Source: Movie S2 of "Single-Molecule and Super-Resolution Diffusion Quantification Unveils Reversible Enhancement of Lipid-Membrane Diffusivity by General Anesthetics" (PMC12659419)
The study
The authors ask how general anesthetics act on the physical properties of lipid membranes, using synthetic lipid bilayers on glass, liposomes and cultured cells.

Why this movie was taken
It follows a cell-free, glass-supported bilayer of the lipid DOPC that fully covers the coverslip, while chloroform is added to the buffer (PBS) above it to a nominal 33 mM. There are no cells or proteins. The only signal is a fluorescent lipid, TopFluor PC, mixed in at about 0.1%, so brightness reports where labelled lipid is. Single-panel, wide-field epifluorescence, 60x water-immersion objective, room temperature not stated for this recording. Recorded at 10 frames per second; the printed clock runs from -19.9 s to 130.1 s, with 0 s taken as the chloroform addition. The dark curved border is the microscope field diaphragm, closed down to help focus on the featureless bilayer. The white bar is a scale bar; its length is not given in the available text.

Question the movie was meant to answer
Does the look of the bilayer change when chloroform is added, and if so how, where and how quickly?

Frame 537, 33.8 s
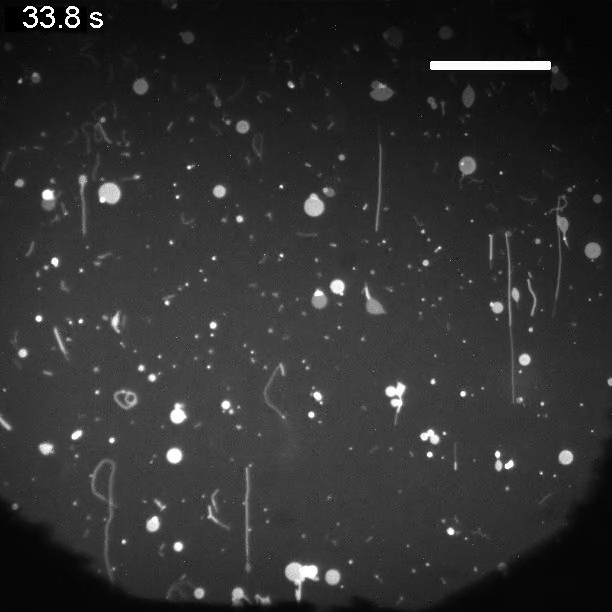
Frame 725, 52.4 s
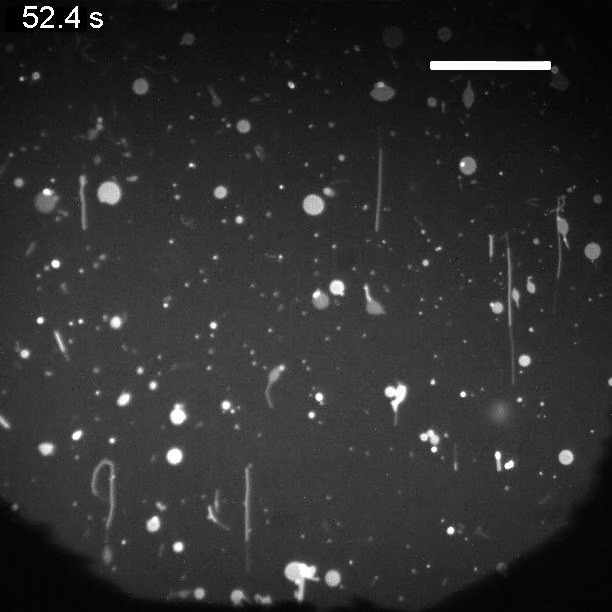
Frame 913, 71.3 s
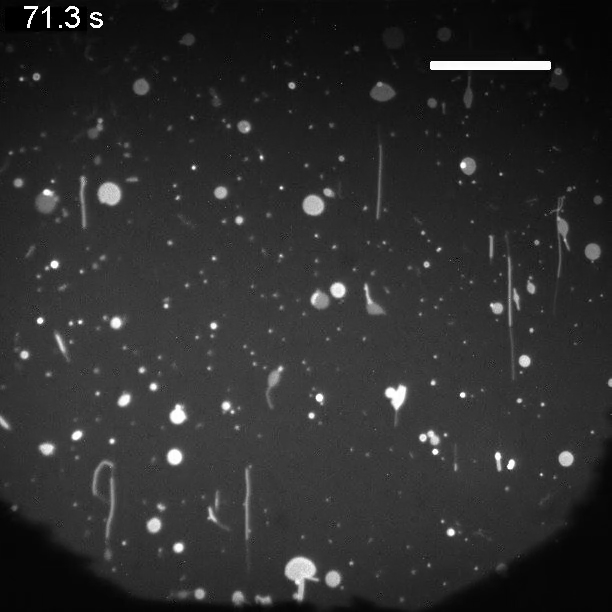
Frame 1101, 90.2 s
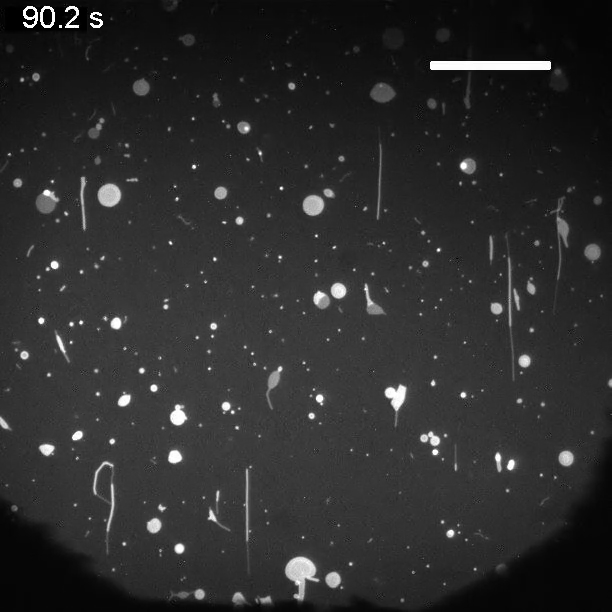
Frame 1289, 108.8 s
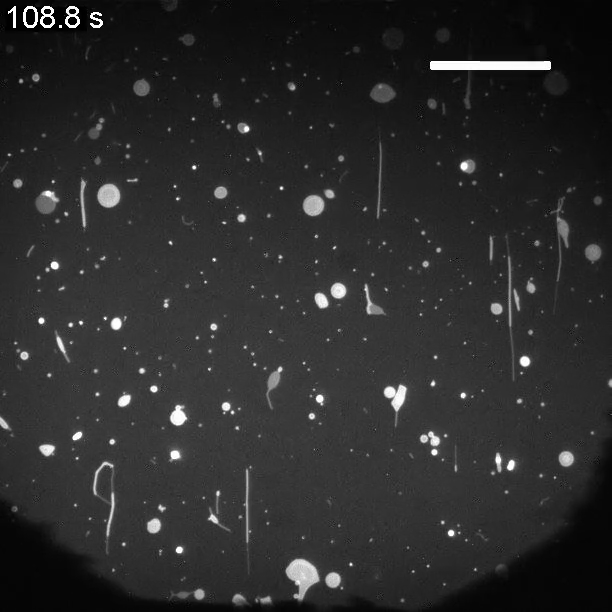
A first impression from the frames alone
One disc spreads a bright cap into a thin sac, then reverses and restacks completely into a bright oval. Seen: between about 34 and 46 s the bright cap shrinks as the dim part grows; from about 76 s the bright part advances with a sharp, fairly straight boundary and by about 102 s the dim part is gone, leaving a smaller bright oval. The notes measured nearly constant total signal in both directions. Inference: a flat double-bilayer sac folds over, or one sac slides over another, with a sharp line between stacked states resembling coexistence of two thicknesses. Reversal within one object argues that a control variable changed sign, possibly adhesion, tension or chloroform.

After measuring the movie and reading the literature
A flat membrane sac folds onto itself
After chloroform makes an artificial membrane sprout tubes that collapse into flat patches, one two-toned patch (1 of 10 examined) stopped growing and over about 25 seconds its dim part doubled up into a smaller patch twice as bright, with almost no change in its total membrane signal.

Chloroform makes the supported DOPC bilayer extrude tubules that collapse into patches, as the authors report. I followed one two-toned patch near the field centre and compared nine others, all picked by hand. Complete restacking occurs in 1 of 10. No height or chloroform measurement exists, so mechanism and cause are untested.

The patch forms at about 8-11 s from a bright clump and curling tubules. Its history has two halves, and only the second matches the first reader. From 14 to 46 s it grows from 6.84 to 10.77 um2 while summed signal rises 40%; the cap stays near 1.5-1.9 um2. In the stated 34-46 s interval the cap loses 0.13 um2 while the patch gains 0.54. That is growth by intake, not a cap spreading out.

The second half is seen. From about 78 s the bright part advances behind a sharp boundary until the dim part vanishes near 101 s. Dim and bright are flat plateaus with ratio near two. If bright is a doubled dim sac, total plus bright area should stay fixed, and it stays at 13.0-13.4 um2 while total falls 11.7 to 8.0 and bright rises 1.5 to 5.4. Over six threshold pairs the slope is -0.88 to -0.95. Exact doubling predicts -1 and the measured levels -1.14, so conservation is close, not exact. The 79-81 s refocus cannot explain the later twenty seconds.

I infer a flat sac folding over, or one lobe sliding over another; these cannot be separated. Tilting is less likely given two flat levels.

A change of sign in a shared control variable is not supported. Between 60 and 85 s two patches lose bright area, (382,92) and (300,570), while four gain, including the target. Three others stay single-level. One patch, (375,300), does go both ways: it unstacks near-conservatively at 28-36 s (slope -0.90, predicted -0.94), then partly restacks, but with signal falling and a late slope of only -0.38. Caps at (245,127) and (468,165) grow above doubling while signal is later lost. Movie S1 shows no such sacs in six frames viewed.

The paper pictures this patch in Fig. 3D and, mid-restacking, at 90 s in Fig. S8, without comment in the text read. Flat vesicle stacks and folding supported layers are published. This is a new case of a known kind, seen once.

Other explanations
1. Two separate overlapping sacs sliding, or a connected lobe, instead of a fold: included in the 0.8. Same levels and conservation; no test here separates them.

2. Rotating, tilting or rounding vesicle, 0.1. For: no z data; bright part moves round the rim at 22-26 s; slope is not exactly the predicted one. Against: flat two-level plateaus, sharp line throughout.

3. Focus change alone, 0.02. For: refocus at 79-81 s near onset. Against: elongated by frame 886, and most growth (2.37 to 5.37 um2, 82-102 s) is later.

4. Lipid exchange dominating the restacking, 0.06. For: raw signal rises ~1% while the supported bilayer fades; bleaching and uptake could offset each other. Against: no large net change.

5. Coexisting phases, 0.02. Against: DOPC with 0.1% dye.

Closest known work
Nearest: PMC7986748 (passages opened): flat vesicles and two-layer flat vesicle stacks on supported bilayers, double bilayers, layer boundaries, membrane reservoirs; tubules retract into flat vesicles. Same: geometry, reservoir-fed spreading. Differs: peptide crystals and Min proteins, charged lipids. Left as new: a chloroform-made patch in pure DOPC doubling near-conservatively, seen once.

PMC13217610 (passages opened): supported bilamellar layers retract and fold through lipid transfer; cooling-driven and ends as tubes.

PMC12550850 (passages opened): weakly adhered vesicles flatten to pancakes or curl up depending on adhesion and volume; osmotic, not extruded.

PMC12659419, the source (passages opened).

Nine searches found no match for this event; the source's ibuprofen reference was not found.

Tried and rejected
Fixed low-threshold pixel counts: exaggerated area loss by refocusing, replaced by half-height areas. Cap-to-sac transfer at 34-46 s: rejected. Clean integer doubling in all patches: rejected. Field-wide switch: contradicted, bright areas move in opposite directions at overlapping times. Steady conservative reversal at (375,300): unstacking passes (slope -0.90), 40-78 s is looser (-1.18, r -0.84, signal -5%), 82-130 s fails (-0.38). Patches (338,289), (110,193) and (313,205) stay single-level by 20 s and later at the thresholds used, and mostly plateau, so restacking is not general. Patches were picked by hand, not sampled.

